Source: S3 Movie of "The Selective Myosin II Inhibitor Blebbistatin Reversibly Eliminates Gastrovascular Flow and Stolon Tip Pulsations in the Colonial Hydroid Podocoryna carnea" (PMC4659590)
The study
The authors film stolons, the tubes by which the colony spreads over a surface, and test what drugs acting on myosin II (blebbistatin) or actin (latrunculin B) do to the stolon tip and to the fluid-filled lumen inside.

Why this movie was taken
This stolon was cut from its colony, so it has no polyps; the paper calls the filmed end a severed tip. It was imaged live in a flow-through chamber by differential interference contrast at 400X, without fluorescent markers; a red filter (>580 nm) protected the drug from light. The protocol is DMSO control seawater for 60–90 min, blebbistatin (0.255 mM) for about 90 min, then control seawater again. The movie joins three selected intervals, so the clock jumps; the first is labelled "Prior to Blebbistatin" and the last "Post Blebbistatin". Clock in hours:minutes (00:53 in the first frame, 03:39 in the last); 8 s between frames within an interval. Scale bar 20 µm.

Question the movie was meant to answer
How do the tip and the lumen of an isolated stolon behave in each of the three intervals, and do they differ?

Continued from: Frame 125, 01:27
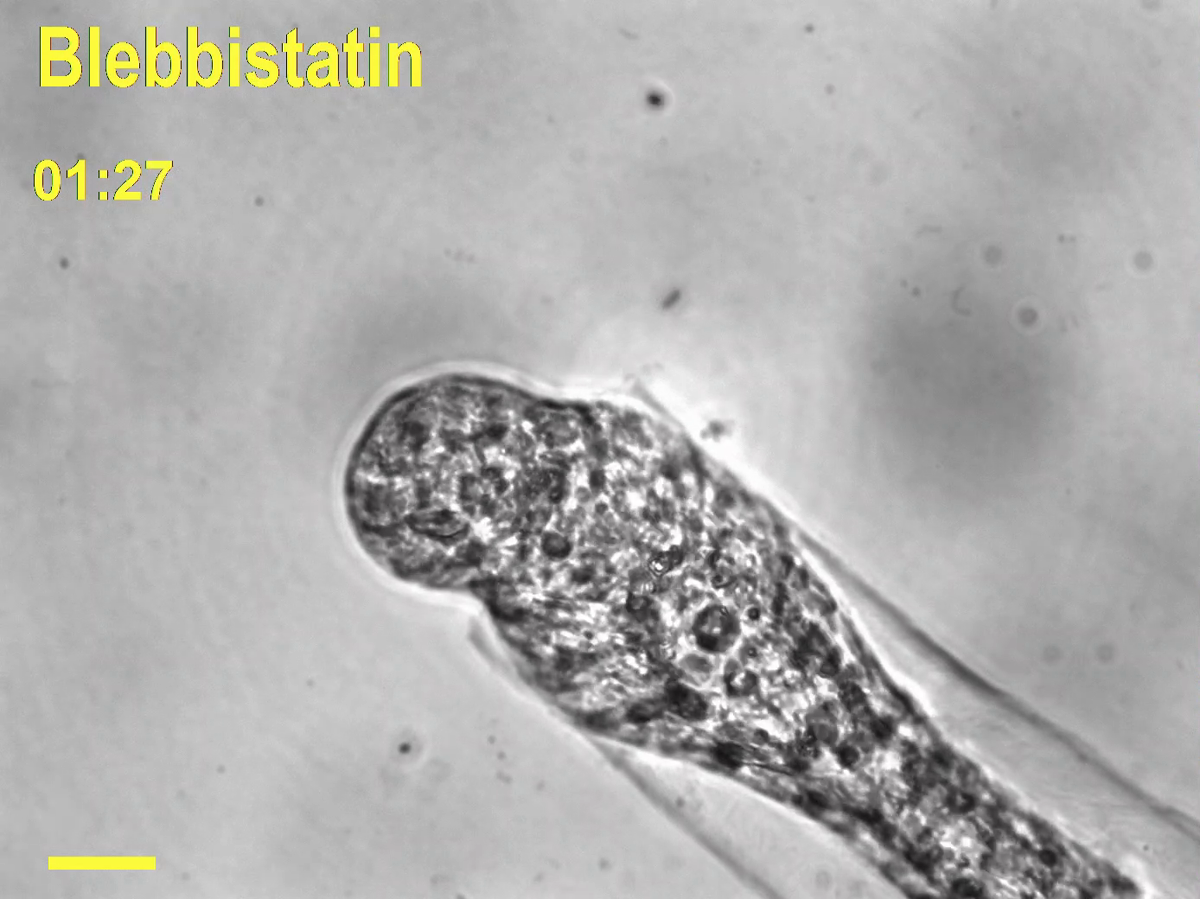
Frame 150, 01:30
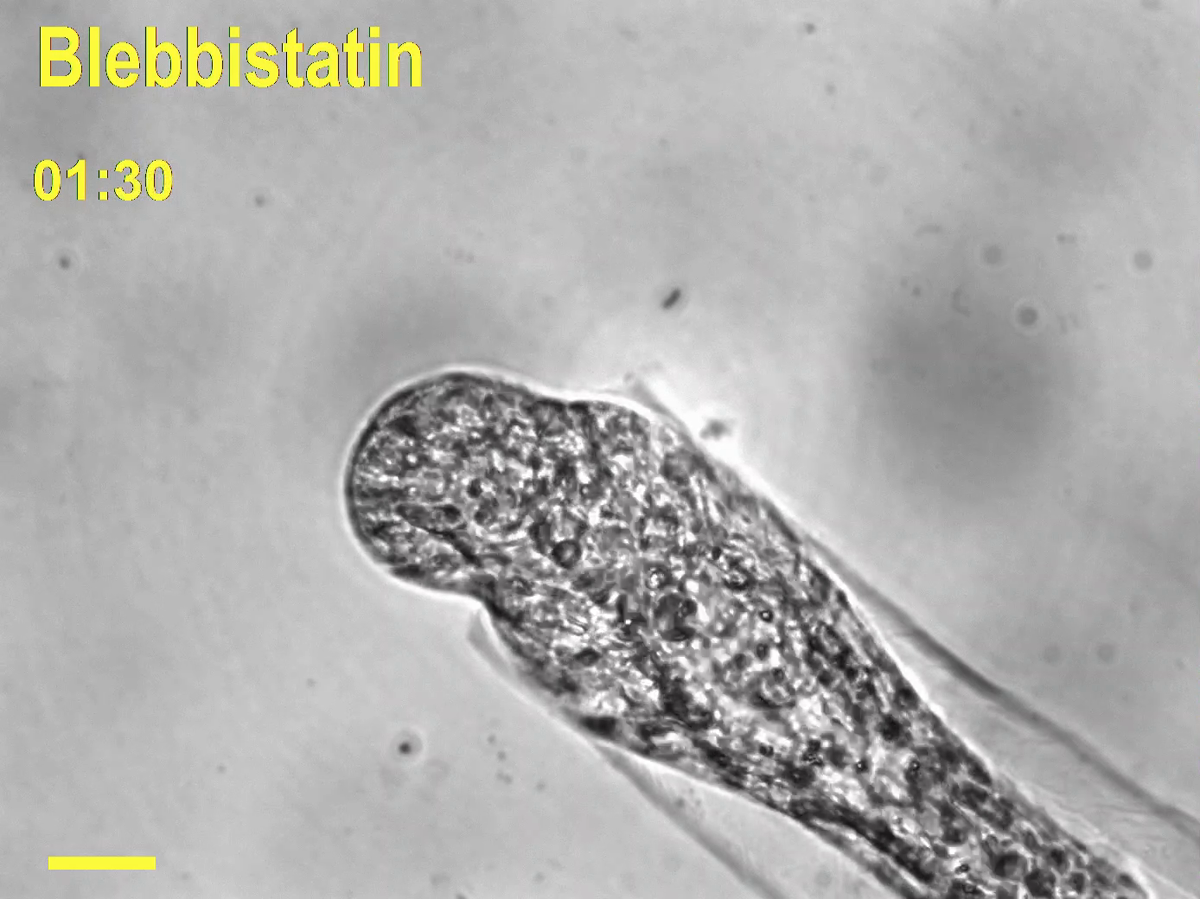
The stolon in blebbistatin now shows transport inside a tube with a still tip. Two rounded bodies of 8–9 µm tumble past each other in the neck, their inclusions shifting from one 8 s frame to the next. One of them reaches roughly 15 µm toward the stalk over about two minutes; a similar body then returns about 10 µm within 8 s and ends 8–10 µm closer to the tip than the first began. Because they overlap on the way, one body cannot be followed throughout. The knob's front, the perisarc and a small dark spot beside them stay put, so field drift is not the cause. A fixed vacuolated gastrodermal cell now looks unlikely. The bodies are more likely loose in a lumen that stays open, though no clear cavity is visible.

In the last minute or so the stalk just behind widens by 3–4 µm, still well short of the perisarc and with no tip retraction. Weak filling from farther back may therefore survive and carry the bodies, while flagella could make them tumble; neither is resolved. The tip has now gone about ten minutes without the control-style retraction and cavity opening, so contents and stalk can move without visible tip pulsation.

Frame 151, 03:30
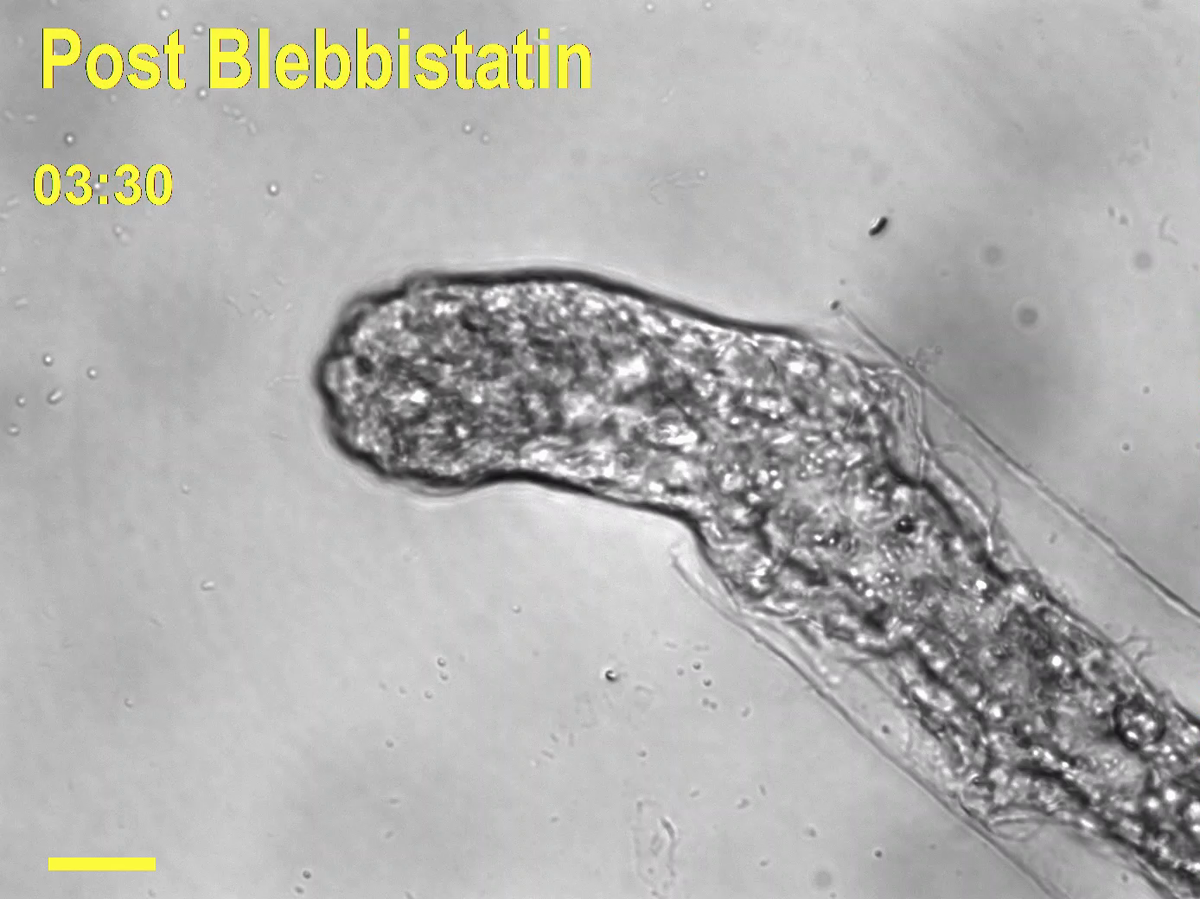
The stolon has extended well beyond its old sheath by the first frame after washout. Measured from the perisarc opening, which moved with the field, its front is roughly 40 µm farther out, averaging about 20 µm per hour. The extension is a tube about 35–40 µm wide that curves away from the sheath axis, more like directed elongation than a simple ballooning bulge. In other hydroids, tips advance largely by tissue movement, so cells from the stalk could supply it. Tissue loosened by the drug and pushed out by internal pressure remains possible. The two-hour gap hides when it advanced, probably mostly after washout.

The tissue has not returned to its control form: the tip lacks the broad 60 µm dome, its front is slightly scalloped, and no cavity is distinct. The sheathed stalk has an irregular edge, with wrinkled films and strands in the gap to the perisarc, perhaps partly detached tissue or new perisarc, although focus differs. One frame cannot show whether pulsation has resumed.

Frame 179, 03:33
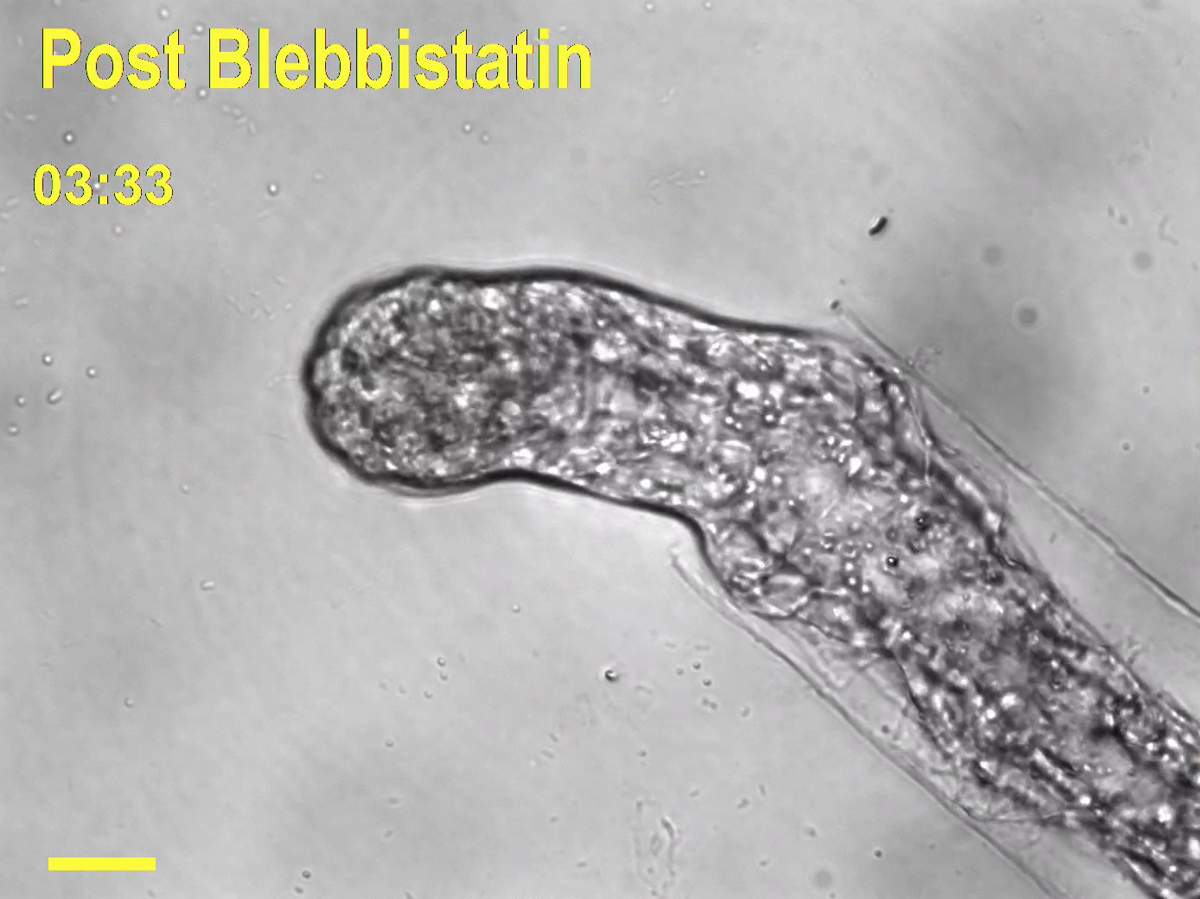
The washed-out stolon pulsates again, so its tissue survived the drug and the loss of tip rhythm was reversible. That supports a need for myosin II over gradual decline of the severed tip, though solvent withdrawal could contribute.

In just under four minutes, the front first fills out smoothly while the neck narrows and pulls from the perisarc, spreading the films and strands beside it. The neck then widens rapidly, within a minute or so, as a pale, granule-filled lumen opens inside it. The front becomes uneven again near the widest stage as it draws back, then starts to smooth as the rear of the neck narrows. This resembles the control order and period, but the front retracts by less than 1 µm, against 5–6 µm before the drug. The scalloped front I called unlike control was therefore probably just the retracted phase.

The front ends about 2 µm farther forward while the perisarc stays fixed. The start and end are both near-retracted stages, so this suggests net advance, although the phases do not match exactly. Whether local contraction or fluid from farther back fills the neck remains unresolved.

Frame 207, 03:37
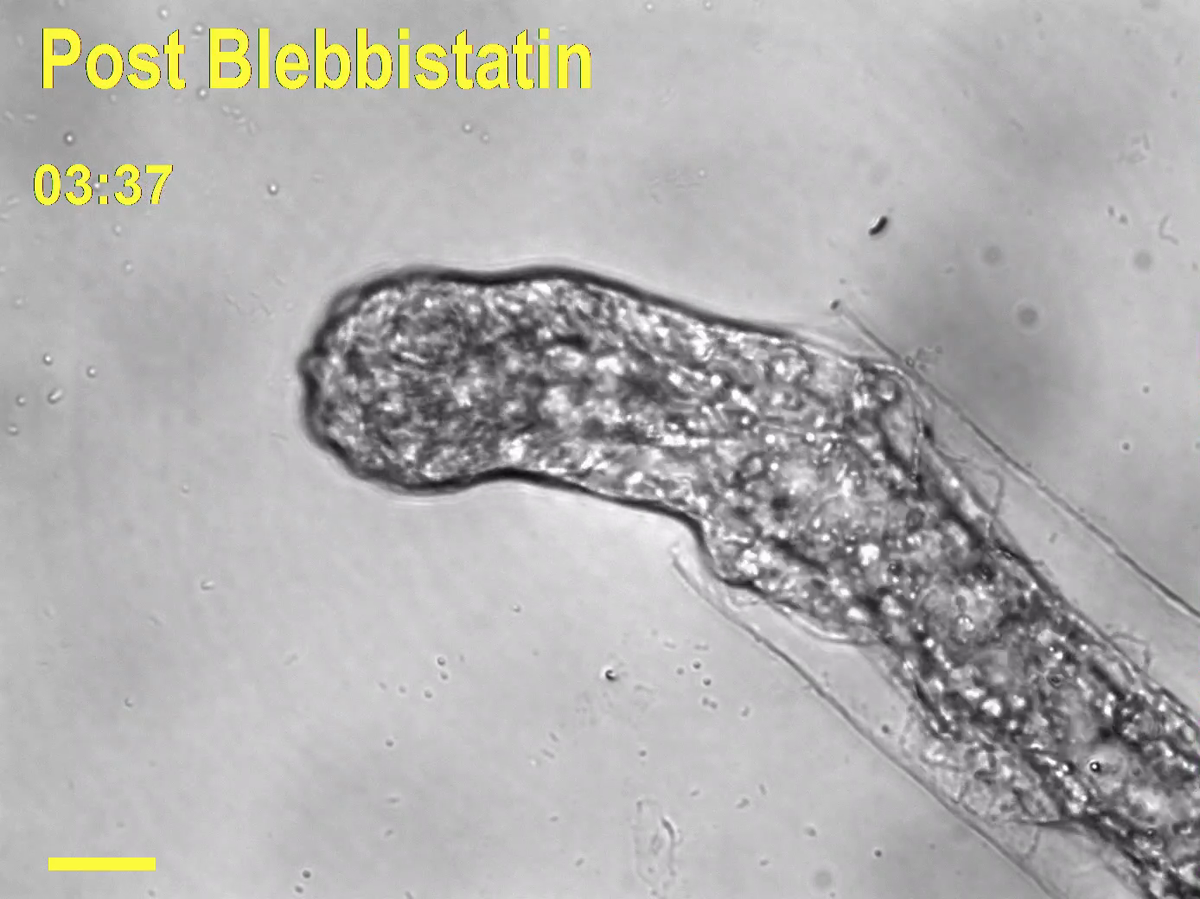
The washed-out stolon completes another full pulsation in just under four minutes, close to the control period, so the recovered activity is a repeating rhythm and not a single twitch. The neck first contracts away from the perisarc, drawing out films and a few rounded cells, probably ectodermal attachments under tension, while the tip becomes smooth and fills out. The neck then reopens quickly, mostly within about half a minute, around a pale, granule-filled lumen, with the tip still smooth and forward. Only near the widest stage does the tip margin begin to scallop, and its front draws back by about 2 µm as the neck starts to narrow again.

Here the neck narrows before the tip smooths, so the neck could be squeezing fluid forward in this phase. Active shape change in the tip's cells remains an alternative.

The tip reaches about 1.5 µm beyond its previous most forward position, but its retracted position differs by less than 0.5 µm from the last one. Part of the gain may therefore be a deeper pulse and not lasting advance.

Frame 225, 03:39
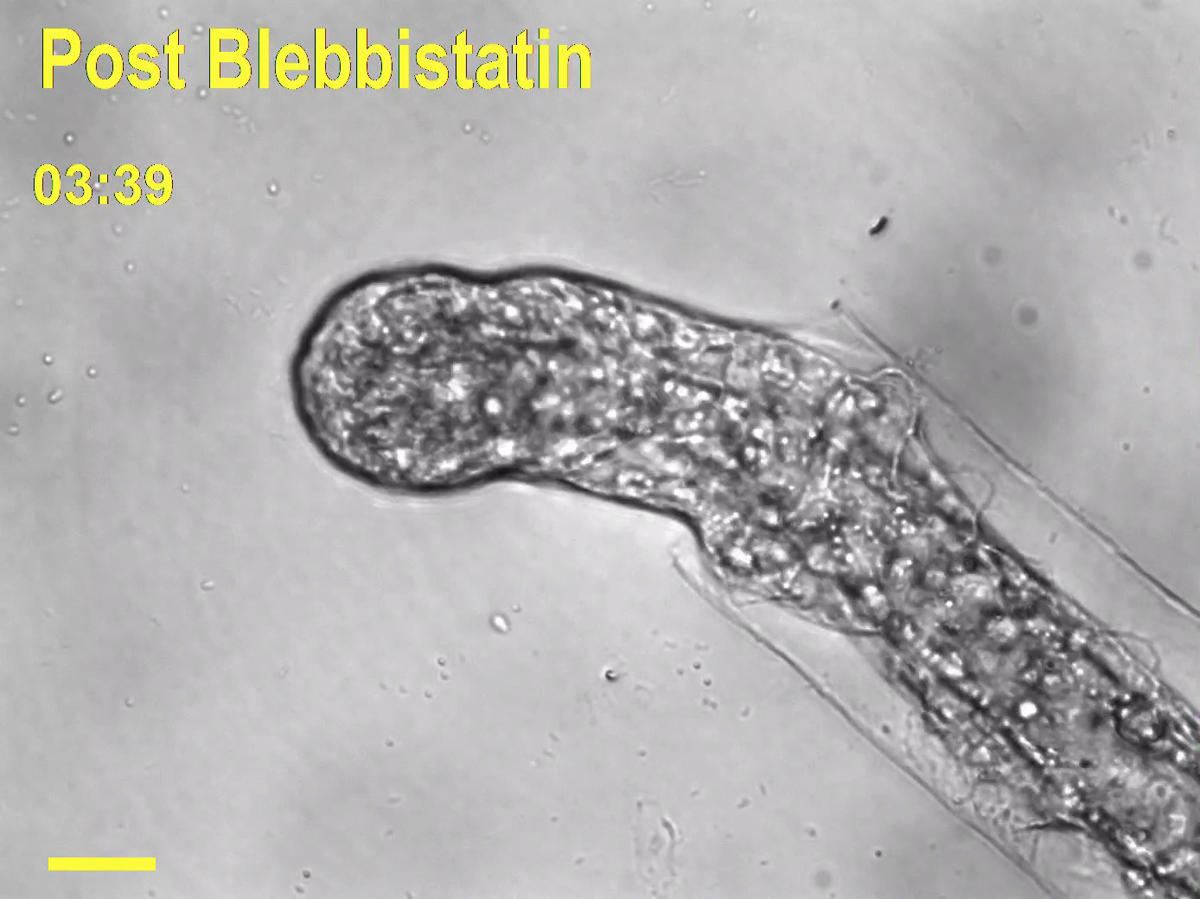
The recovered stolon goes through the emptying half of another pulsation and starts to refill, so the rhythm persists to the end of the record. Over about a minute the sheathed stalk narrows and its pale lumen closes, while the scalloped tip smooths and rounds. The front then creeps out by 2–3 µm, with the perisarc still. Narrowing behind and filling in front overlap, which fits fluid squeezed forward by stalk contraction, but active re-rounding of the tip's own cells is not excluded.

By the end the stalk is broadening again around spaced granules and the front has begun to slip back by just under 1 µm, though its outline is still smooth. A shallow waist now sets the tip off from the tube behind, perhaps where the wall resists internal pressure better than at the dome.

Across the three intervals, tip pulsation was present before blebbistatin, absent in it and present after washout. The stalk kept weak, slow width changes in the drug, so inhibition was not complete stillness. This supports a myosin II requirement, though one stolon cannot show which cells contract. Part of the forward shift is cycle phase, so it does not measure growth.

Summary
The isolated stolon is a two-layered epithelial tube around a lumen. It has no polyps, yet its own tissue widens and narrows that lumen rhythmically. Before blebbistatin (clock running down from 00:53 to 00:44), it completed two cycles of just under four minutes and began a third. The stalk behind the tip widened as the dome drew back 5–6 µm, with tissue nearest the tip moving most, so the end shortened lengthwise. The dome then re-extended before the neck just behind it narrowed.

In blebbistatin (01:21–01:30), tip pulsation was absent for about ten minutes. The stalk still changed width slowly by a few micrometres and loose bodies moved inside the neck. A rounded knob already projected about 25 µm beyond the former front.

After washout (03:30–03:39), pulsation was present again at a similar period, with tip retraction of only about 0.5–2.5 µm. The tip now lay about 40 µm farther out on a curved tube. The fluid may be driven by contraction farther back, by local shape change, or both. The movie does not separate these.

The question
The intervals clearly differ. Before the drug (00:53–00:44), the lumen opens and closes and the tip retracts and re-extends. In blebbistatin (01:21–01:30), the tip front stays within about 0.5 µm and no cavity opens at the tip, yet contents move and the stalk swells weakly. After washout (03:30–03:39), lumen and tip cycle again in a narrower, longer stolon.

The movie answers the behavioural question clearly for this stolon, but its cause only partly. Recovery supports a reversible myosin II requirement, and the study's companion movie of an intact stolon also shows tip pulsation lost in blebbistatin and present after washout. Still, this is one severed stolon, with no untreated time course of its own, and the two-hour gap hides when pulsation stopped, when it resumed and when the tip advanced.

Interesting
1. Contents and stalk moved without tip pulsation. By 01:30 rounded bodies had travelled roughly 15 µm toward the stalk and back, tumbling past each other, and the stalk had widened 3–4 µm. Gastrodermal flagella, weak flow from farther back, or incomplete inhibition could explain this. The movement is sure; its cause is a guess. Track beads in the lumen, with high-speed imaging of flagella and a blebbistatin dose series.

2. The stolon lengthened across the drug and washout gaps, emerging as a tube narrower than the old dome. Myosin-dependent pulsation may not be needed for all advance, or loosened tissue may have been pushed out by pressure. The extension is certain, its timing and mechanism are not. Film continuously beside solvent controls, with marked cells and a cell-division label.

3. In the second control cycle the stalk began to narrow as the tip re-extended, about a minute before the neck closer to the tip closed. A constriction travelling tipward could push fluid into the dome. I am only moderately sure, because the delay is clear in one cycle. After washout the neck opened faster than it closed, but before the drug both changes could be abrupt. Image the whole stolon with labelled myosin, then block flow behind the tip.

